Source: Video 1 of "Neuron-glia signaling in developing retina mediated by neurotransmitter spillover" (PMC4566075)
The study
The authors image calcium or glutamate sensors in isolated whole-mount mouse retinas from before eye opening, while recording electrically from retinal ganglion cells. They ask whether and how Müller cells, the main glia of the retina, respond to the spontaneous neuronal activity (retinal waves) present at these ages.

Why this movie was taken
It compares two ages, postnatal day 9 (P9, top row) and day 11 (P11, bottom row), each in control solution (left) and with 25 µM DL-TBOA, a blocker of glutamate uptake (right). The black area at top right is empty. Müller cells express the calcium sensor GCaMP3 (GLAST-CreER::GCaMP3 mice; green, brighter when calcium rises). These are two-photon views in the plane of the inner plexiform layer, a synaptic layer, where Müller cell stalks appear as round spots and lateral processes as other shapes. No stimulus is described for this movie. The study imaged at 0.74 or 1.7 frames per second; the rate and playback speed here are not given. Scale bars 20 µm.

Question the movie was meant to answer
Does Müller cell calcium change over time, where, and does this differ with age or with DL-TBOA?

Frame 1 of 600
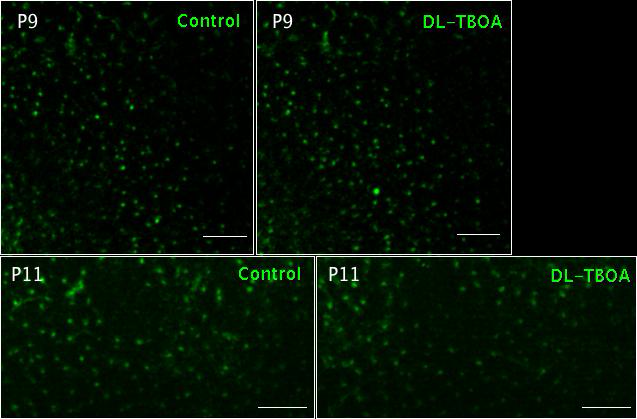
Müller glia span the retina radially, so this plane through the inner plexiform layer cuts their stalks crosswise into scattered dots, with finer lateral processes reaching among the synapses between them. The two ages straddle a change in circuitry: in the mouse, spontaneous retinal waves are mainly cholinergic until about P10, then driven by bipolar cell glutamate from P10 to P14 (PMC4861735). Müller cells clear glutamate through transporters such as GLAST. DL-TBOA hinders uptake, probably only partly in the glia at 25 µM (PMC8806189), so glutamate should linger and spread farther, both exciting neurons more and reaching glial receptors. The experiment asks whether the glia answer with calcium rises, in stalks or processes, and whether that changes between P9 and P11.

Most Müller cells now look near rest: GCaMP3 is dim and punctate in all four recordings, with no group of neighbouring stalks lit together. The exception is one P9 stalk in DL-TBOA, far brighter than its neighbours. The two P9 views show the same field, and no comparably bright stalk sits at that site in control; a calcium rise in a single cell is therefore likelier than high sensor expression, though one frame cannot prove it. The gradual dimming across each field probably reflects uneven depth or expression, so only changes over time will report calcium.

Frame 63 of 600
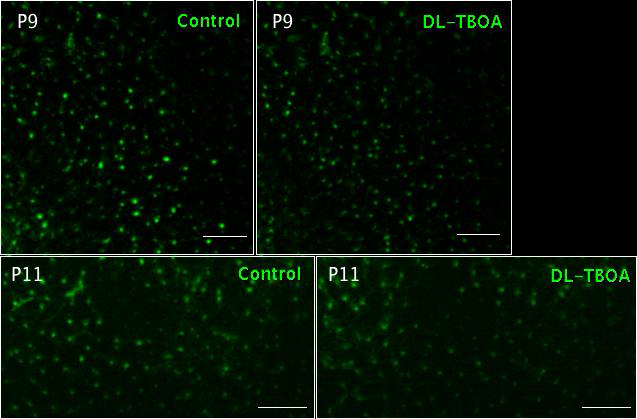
Müller cells in the P9 control retina have now raised their calcium together. After staying near rest for most of the interval, many scattered stalks brightened late and within a short window, mainly across the centre and the lower part of the field. Dim neighbours sit between the bright stalks and the landmarks have not moved, so a focus shift is unlikely. Near-coincident rises in separate cells suggest a shared trigger, probably transmitter spilling from synapses during a retinal wave; glia-to-glia spread remains possible, and without the neuronal recording the wave itself is not shown. The silent stalks may belong to cells that received less transmitter or were less responsive.

In P9 DL-TBOA, the lone bright stalk stayed high for much of the interval, then returned to the level of its neighbours. That supports a long, single-cell calcium transient over high sensor expression. Neither P11 recording shows a coordinated rise, but this stretch is too short to establish an age or drug difference.

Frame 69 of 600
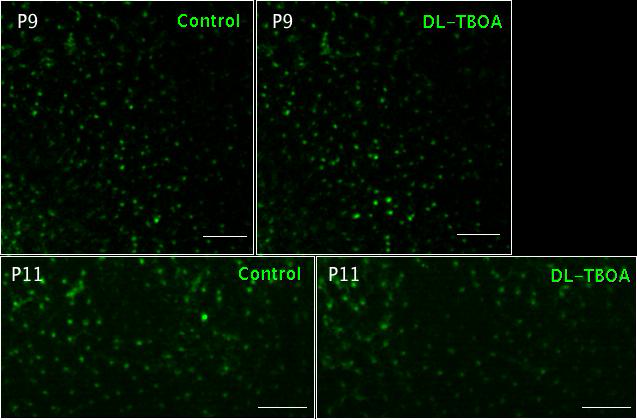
The Müller cells of the P9 control retina are clearing the calcium they took on together. Their stalks hold bright for a frame, then dim over the next two or three until most match their resting neighbours. This joint return confirms a brief shared transient, with pumps probably returning calcium to stores or out of the cell once the trigger fades.

In P9 DL-TBOA, a small cluster of neighbouring stalks has just brightened, while most others stay dim. Two match the positions of stalks that responded in control, so if the field is the same, these cells may be especially responsive or close to active synapses. Lingering glutamate could drive this local rise, but its similarity to control means a drug effect is not shown.

In P11 control, one stalk brightened over about two frames and stays high while its neighbours remain at rest, which suggests an event within a single cell rather than a field-wide signal. P11 DL-TBOA stays quiet.

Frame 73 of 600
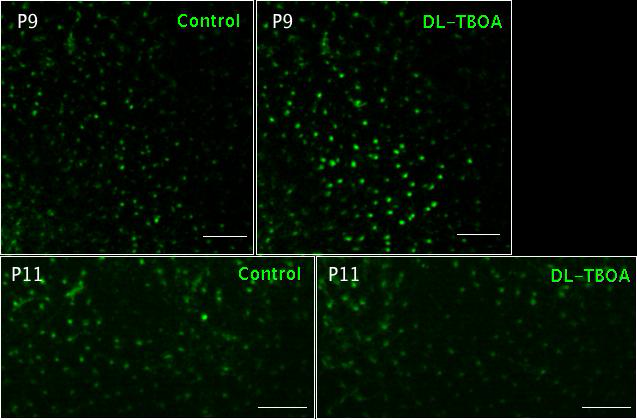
The Müller cells of the P9 retina in DL-TBOA are passing through a calcium event that sweeps across the field. What I called a local cluster was its leading edge: calcium rises next in stalks at the centre of the field, then in stalks farther up, over about four frames. Some of the first responders have already dimmed as later ones brighten, so each cell has its own brief transient rather than all rising together. A focus shift would not recruit cells in this order.

A retinal wave releasing transmitter along its path could produce this sequence, with blocked uptake letting glutamate reach more glia. Glial signalling from cell to cell remains possible, and without the true frame rate I cannot use speed to separate them. One irregular patch, perhaps a lateral process, also lights up late.

The P9 control cells stay near rest. In P11 control the single stalk is still raised but fading slightly, and P11 DL-TBOA remains quiet.

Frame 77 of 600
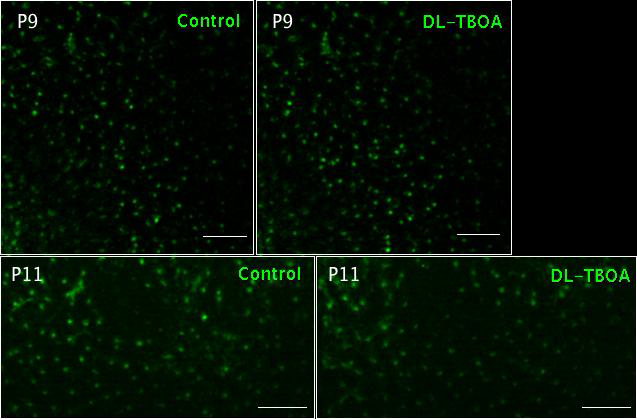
The P9 Müller cells in DL-TBOA are ending their shared calcium event. Recruitment ran on for only a frame or two, as a few stalks on the flank opposite the dark edge of the field brightened, including a close pair beside the centre. Calcium then fell across the field, and most stalks are now near rest, the late responders and a short row at the lower border lagging slightly. The irregular patch dimmed too, so if it is a lateral process, it also had a brief transient.

This recovery takes only a few frames, roughly as in control, so the partly or fully blocked transporters do not seem necessary to end the glial signal. Diffusion of transmitter, receptor desensitization and calcium pumping could do so, though one event per condition is a weak comparison.

In P11 control, the single stalk's calcium is falling more slowly, in keeping with an isolated event within that cell. P9 control and P11 DL-TBOA remain quiet.

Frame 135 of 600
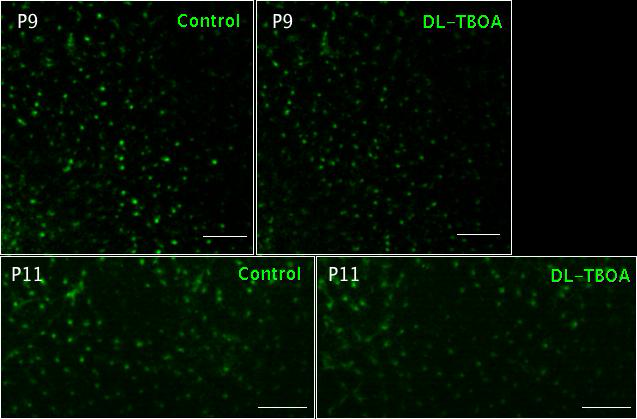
The Müller cells of the P9 control retina have raised their calcium together a second time, after resting since their first response. Stalks through the centre and lower field, plus some farther up, are bright alongside dim neighbours, and a few elongated profiles, probably lateral processes, have brightened too. Most joined within the last two frames. About 70 frames separate the two rises, which suggests a repeating trigger. In the second postnatal week waves recur at roughly 1.6 per minute (PMC7177749), which would fit if each frame is one image at the faster rate; neuronal activity is not shown here.

The P11 cells in DL-TBOA have made their first shared responses. Near frame 91 about 16 scattered stalks rose together and were back near rest within three or four frames; a weaker group of about nine followed near 124. P11 glia can therefore respond as a group when uptake is hindered.

The P9 cells in DL-TBOA, having recovered, raised calcium again in about 16 stalks, mostly in the lower and central field, at 84–88, then rested. This second, smaller response came only about 13 frames after the first peak, so it may be an aftershock of lingering transmitter or a separate weak wave. In P11 control the single stalk decayed slowly, and a few others rose alone.

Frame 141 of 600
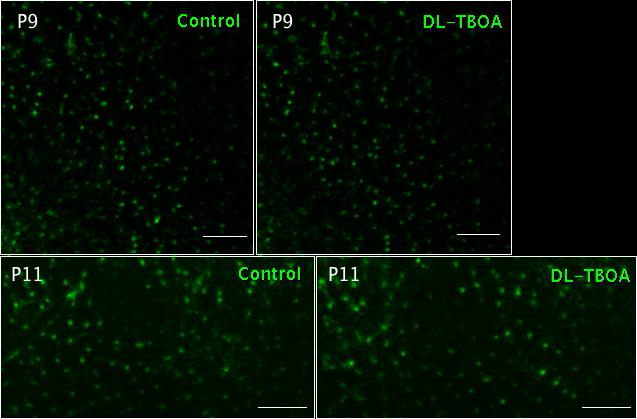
The P11 Müller cells in DL-TBOA are at the peak of their widest shared calcium rise so far, about 50 frames after the one near 91. One stalk in the lower field, on the side nearer the P11 control, rose two to three frames ago; its neighbours followed, and stalks toward the upper field and the far side have now joined, including a bright pair on the far side. The onset time depends clearly on position, so calcium recruitment moves across the field at roughly 25–35 µm per frame, while dim cells remain between the responders. A retinal wave releasing glutamate along its path would recruit the glia in this order, though glial spread is not excluded without the true frame rate or neuronal recording.

In P9 control, the second event is over. Stalks away from the dark edge tended to rise up to a frame later than those toward it, a weak trend that only hints at a direction. Most cells recovered within about three frames, as in the first event, and more of the same stalks took part in both than chance would give, so some glia are probably more responsive or closer to active synapses.

In P9 DL-TBOA, a few stalks brightened briefly, one after another. P11 control shows no coordinated rise.

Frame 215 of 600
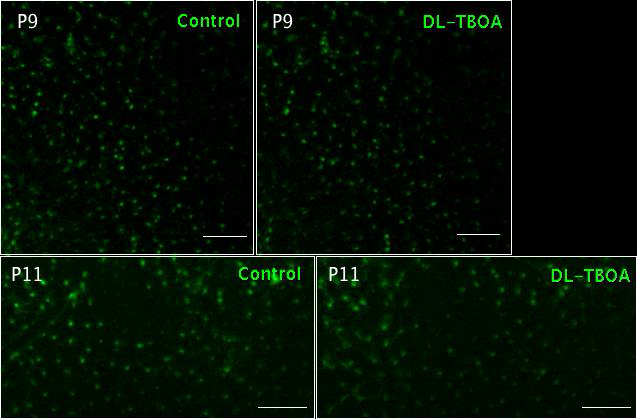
The P11 Müller cells in control solution have now shown two brief calcium responses involving several cells. Near frame 153 about 20 scattered stalks rose together, one with a haze around it that probably comes from its fine lateral processes, and most were back near rest within three frames. About a dozen frames later a second, smaller group of about ten rose, mainly on the side away from the DL-TBOA view; some had also taken part in the first. Blocked uptake is therefore not required for P11 glia to respond together. A wave releasing transmitter could have recruited them, but their order is unresolved in the first response.

The P11 cells in DL-TBOA cleared their shared rise within about three frames, so hindering uptake did not hold calcium high. They then gave a faint grouped response of about a dozen stalks near 193. The spacing of their groups, 91, 141 and 193, is fairly even, as a recurring wave would produce. Both P9 fields stayed quiet throughout.

In P11 control, a small patch near the upper edge has just brightened, either a local event or the start of another shared rise. Long thin processes in this field are also sharper since it shifted slightly around frames 134–145, so their appearance probably reflects focus rather than calcium.

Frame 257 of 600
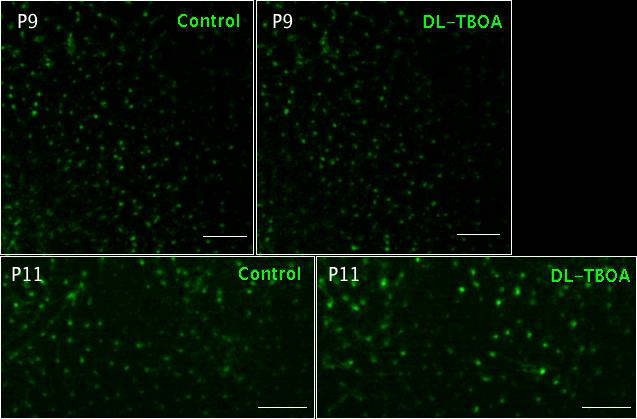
The P11 Müller cells in DL-TBOA are at the peak of their largest shared calcium rise so far, with about 50 stalks, a third of those visible, taking part. They were near rest until two frames ago, then brightened across the field, most strongly on the side away from the P11 control. Fine streaks beside one of the brightest stalks are probably its lateral processes, so calcium seems to rise in the branches that reach among synapses as well as in the stalk. Dim cells remain between the responders, which argues against a focus shift. Lower stalks led by only about a fraction of a frame, no more than line-by-line scanning would give, so this rise is close to simultaneous, unlike the ordered one at 141.

Most stalks that responded at 141 respond again, joined by others. The same recurring trigger, such as glutamate from successive waves, may therefore have been stronger or spread wider this time.

The P9 cells in control solution meanwhile had a third shared rise, at 238–242. It was sparse, about 16 stalks, beginning with cells toward the dark edge and reaching those on the opposite side two or three frames later. P9 DL-TBOA stayed at rest. In P11 control the small patch near the upper edge faded without recruiting neighbours, so it was a local event.

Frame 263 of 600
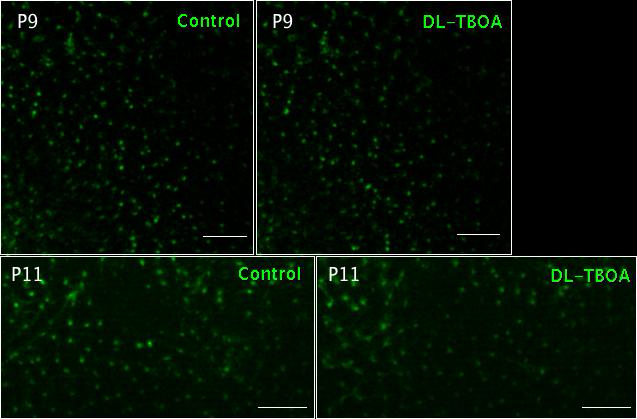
The P11 Müller cells in DL-TBOA have ended their largest shared calcium rise almost in step. Stalks stayed bright for one more frame, fell sharply in the next, and were mostly near rest one or two frames later. The brightest stalk lagged slightly, and the streaks beside it faded at nearly the same time, so if they are its processes, stalk and branches cleared calcium together. The joint fall suggests that the shared drive ended across the field while pumps and perhaps receptor desensitization brought calcium down. A wide response is thus cleared about as fast as the smaller ones before it, even with uptake hindered.

In P11 control, two adjacent spots brightened over the last three or four frames without recruiting others. They lie only a few micrometres apart, so they could be neighbouring stalks or parts of one cell. In P9 DL-TBOA, a single small spot has just brightened, probably a local event. P9 control remains near rest.

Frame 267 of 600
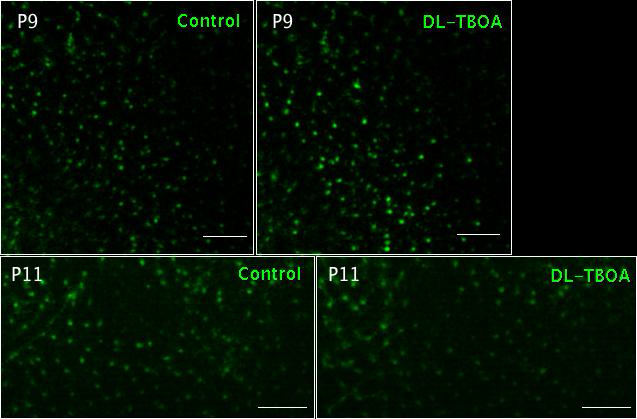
The P9 Müller cells in DL-TBOA are again raising calcium together, at almost the scale of their first response: about a quarter of the visible stalks take part. Recruitment is staggered over four to five frames, but without a clear direction. The earliest stalks lie in the lower field, both toward its dark edge and, including a bright pair, low on the opposite flank; others near and far then join, and some early responders are already dimming as others peak. Onset does not follow distance from the first cells, unlike the first event, which spread out from a lower cluster. Many more stalks take part in both events than chance would predict, so a set of especially responsive cells, or cells close to active synapses, probably shapes the pattern more than one repeated path does. Transmitter from a wave arriving over several sites, or slow spillover reaching cells at different times, could produce this stagger.

The small spot noted before faded as the others began, so it was probably a separate local event, though it could have been an early responder.

In P11 control, the two adjacent spots are losing calcium together, having recruited no visible neighbours. P9 control and P11 DL-TBOA remain near rest.

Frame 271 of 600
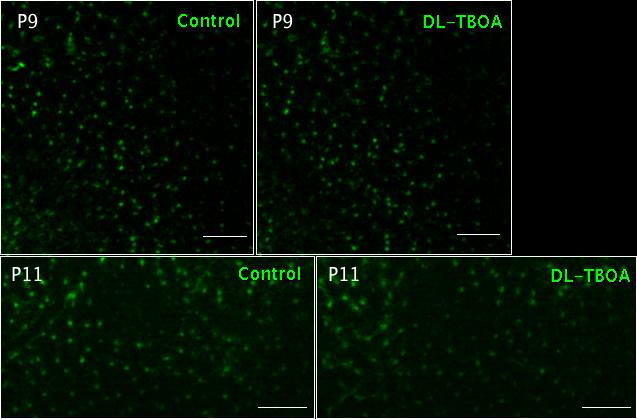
The P9 Müller cells in DL-TBOA are ending their second shared calcium event. The brightest upper stalk lost most of its calcium within two frames, while a nearby upper pair and a stalk beside the centre peaked only as it faded. Close neighbours thus differ in timing, so a passing front alone does not set the order; each cell's synaptic input or receptor sensitivity probably adds its own delay. Most stalks are now near rest, again within a few frames, which fits brief drive and rapid calcium pumping despite blocked uptake. The short row at the lower border lags as it did in the first event, hinting that slower recovery belongs to those cells.

In P9 control, a curved, elongated profile at the field's edge, probably a lateral process, brightened abruptly about two frames ago and remains high while nearby stalks stay at rest. A process may therefore signal without a field-wide event. Both P11 fields show no new shared rise.

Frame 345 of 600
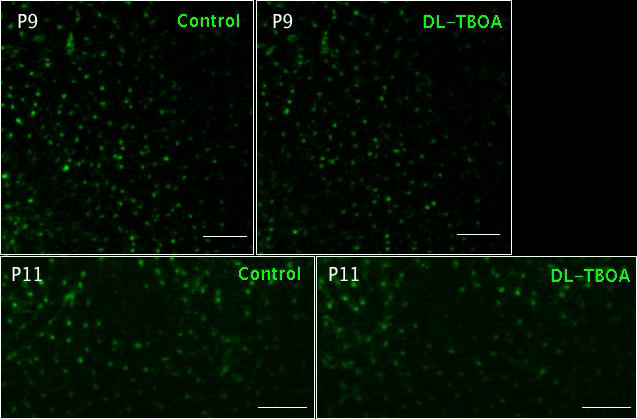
The Müller cells of the P9 control retina have begun a fourth shared calcium response. Within the last two frames stalks near the centre, at the field edge and on the flank toward the dark side brightened while many between them stayed at rest, and more are joining. That scatter argues against spread only between touching neighbours and fits transmitter reaching selected cells, perhaps from a wave, though no direction is resolved.

Before this, the curved profile held its calcium high for about 25 frames, up to frame 300. Both control views jump at frame 301, probably a join between two recordings or a refocus, and the profile is dim from then on, so when and how it recovered is unknown. A stalk at the same edge was then bright for roughly a dozen frames without recruiting others. These isolated signals outlast the shared transients, so they probably have a different source, such as prolonged local input or release from stores.

The P11 DL-TBOA recording ended at frame 300, and from 301 it plays again from its first frame, so nothing in that view is new activity from here on. In P9 DL-TBOA, which runs on without a jump, a few lower stalks are briefly brighter, too few to call a shared rise. P11 control stays near rest.

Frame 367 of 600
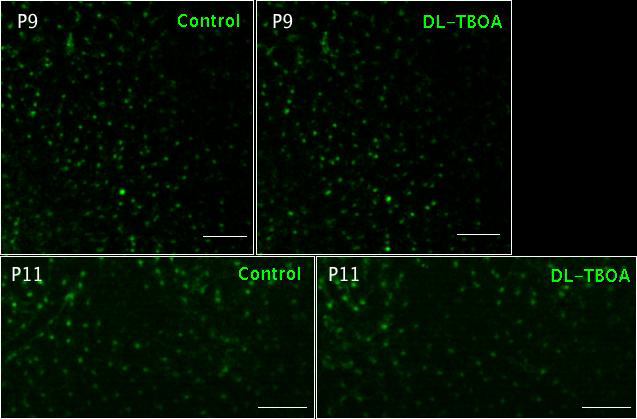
The Müller cells of the P9 control retina have completed their fourth shared response, which grew to 37 stalks, about one in eight of those visible, by frame 347 and was over about two frames later. Stalks at the field edge and near the centre rose and fell first, while others toward the dark side and farther up peaked as they faded. This brief, staggered response fits a short transmitter pulse reaching only some cells.

One lower stalk in P9 control then raised its calcium alone, a small rise near 360 followed by a sharp one two frames ago, while its neighbours stayed at rest. That suggests a trigger within or very close to that cell, such as store release or local synaptic input.

The P9 cells in DL-TBOA are in another shared rise, much smaller than the two sweeping events. Over the last two to three frames about 14 stalks have brightened, one near the centre first and then several in the lower field, including the row at the lower border. Most also took part in both large events, so the same responsive cells answer weak and strong triggers. P11 control shows no shared rise, and the P11 DL-TBOA view is still replaying its earlier frames.

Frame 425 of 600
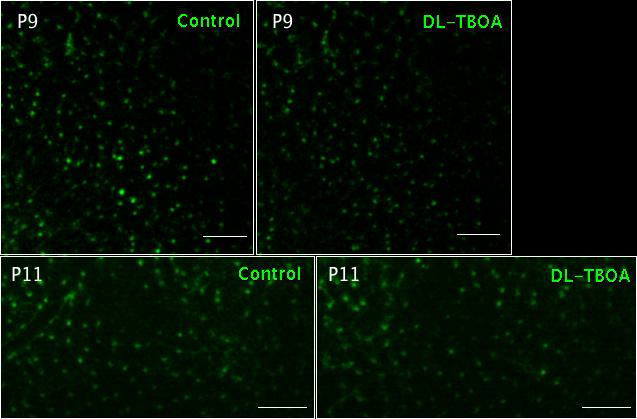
The Müller cells of the P9 control retina are at the peak of a fifth shared calcium rise. Within the last three frames, stalks near the centre, in the lower field and out toward the dark edge brightened amid resting neighbours, with no clear direction. Transmitter from a retinal wave, reaching some cells more than others, would explain the scatter.

The lone lower stalk is informative here: its calcium has stayed high for 60 frames, yet no neighbour joined until distant stalks rose too. High calcium in one cell therefore does not readily spread to those around it, which weakens the case for glia-to-glia propagation. Its long signal probably reflects sustained store release or calcium entry within that cell.

The P11 cells in control solution responded together again. Near frame 411, about 16 scattered stalks across the field rose and returned to rest within about three frames, and a smaller, weaker group of about a dozen followed near 420, much as a main and a secondary response came together near 153 and 166. P11 glia thus repeat shared responses without blocked uptake.

In P9 DL-TBOA, a few stalks nearer the centre joined for two or three more frames and the response then ended. The rise seen in the P11 DL-TBOA view near 391 is a replay of the one at 91.

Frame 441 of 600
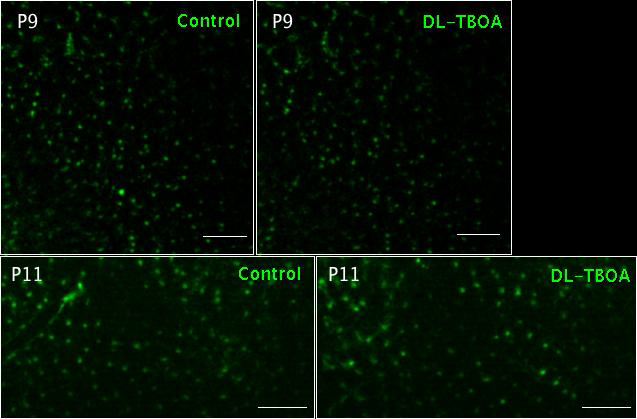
In P11 control, a branched, elongated process is holding its calcium high. It roughly doubled its signal between about frames 428 and 432, then rose a little further, while surrounding stalks stayed at rest. This looks like a sustained local signal, perhaps in a glial process along a capillary, though no vessel is labelled. It began several frames after the second small group response of this field had faded, so it is probably not part of that response. A process can therefore hold calcium longer than the three frames or so of the shared stalk transients.

The P9 control cells ended their fifth shared event within three to five frames. The lone lower stalk stayed high throughout, so its sustained calcium is separable from the shared drive. P9 DL-TBOA shows no shared rise.

The bright stalks in P11 DL-TBOA are not a new response: this view is replaying the rise already seen at frame 141, so it adds nothing to the count of events or to evidence that these cells respond repeatedly.

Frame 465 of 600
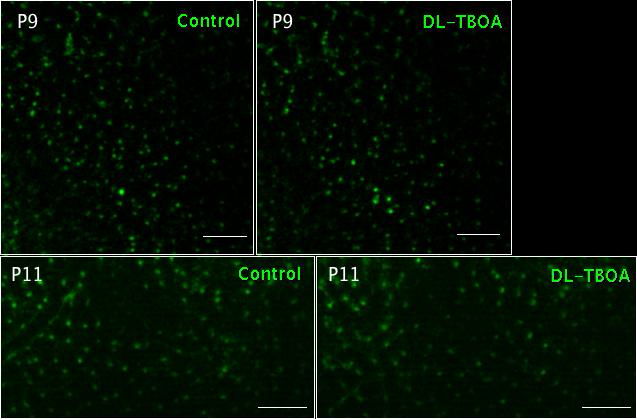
The P9 Müller cells in DL-TBOA are in another shared calcium event, small like the one near 367. Over the last three or four frames, a tight group of stalks in the lower field and several outlying ones brightened, about 15 in all, while most cells stayed at rest. The first large event also began with a lower cluster. Two stalks in today's group had brightened briefly about 8 to 12 frames earlier without recruiting the field. That favours a locally excitable patch, with responsive glia or active synapses, though a wave arriving from that side remains possible. Most responders had taken part in the large events too.

In P11 control, the branched process lost its calcium within about four frames, after holding it for about 15, and one stalk elsewhere rose briefly alone. Its fall was as abrupt as that of stalks after a shared rise, so a long signal need not mean slow calcium removal; a longer drive is likelier.

The lone P9 control stalk has stayed high for about 100 frames without visibly recruiting neighbours, so its calcium remains under local control. The P11 DL-TBOA view is replaying earlier frames.

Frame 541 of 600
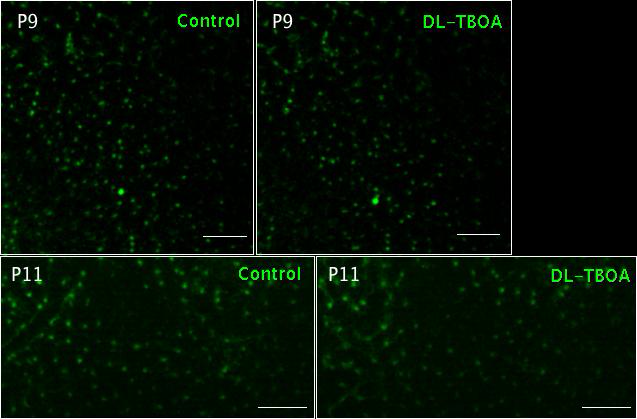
The P9 Müller cells in DL-TBOA have mostly returned to rest, but one lower stalk now holds its calcium high. The cluster that brightened last time faded within a few frames, with a handful of late stalks near 469. About 50 frames after it began, about 20 scattered stalks near the centre and on one flank brightened at 514–520, another small shared response. One member of the earlier cluster had started to rise a few frames before them, far more strongly, and has stayed bright for about 30 frames while the others recovered within three or so.

Store release or calcium entry in that cell probably started or prolonged its signal, although a shared trigger arriving there first is possible. The P9 control stalk, still high after about 175 frames, shows that such long signals do not need blocked uptake. Neither cell has visibly recruited its neighbours.

The P9 cells in control solution had a sixth shared rise at 507–512, in about 27 stalks, again over within a few frames. It came about 85 frames after the fifth, which had followed the fourth by about 78, so the control rhythm is fairly steady.

In P11 control, the branched process stays dimmer and no shared rise occurred. The P11 DL-TBOA view is replaying earlier frames.

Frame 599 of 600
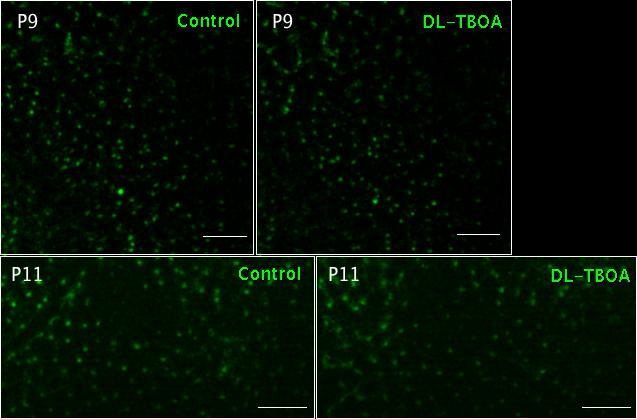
The P9 Müller cell that held its calcium high in DL-TBOA has let it fall. Its stalk stayed bright until about frame 576, then lost most of its excess calcium within about six frames. Even this signal, some 65 frames long, can therefore end quickly while uptake is hindered. A weak group of about ten stalks rose with a hint of the same site at 593–596; nearly all had responded in the first large event. The P9 control stalk is still high after more than 230 frames with no visible recruitment of its neighbours, so sustained store release or calcium entry probably maintains it, though damage to that cell is possible.

In P11 control no shared rise occurred. The large rise in the P11 DL-TBOA view near 557 is a replay of the one at 257.

Over the movie, shared rises recurred at P9 with or without DL-TBOA, the two largest with it. At P11 they also occurred in control, but in fewer stalks, whereas with DL-TBOA they came more often and reached up to a third of the stalks, all within 300 recorded frames. That fits uptake limiting glutamate spread more strongly at P11, or the drug making waves more frequent; one field per condition leaves this tentative.

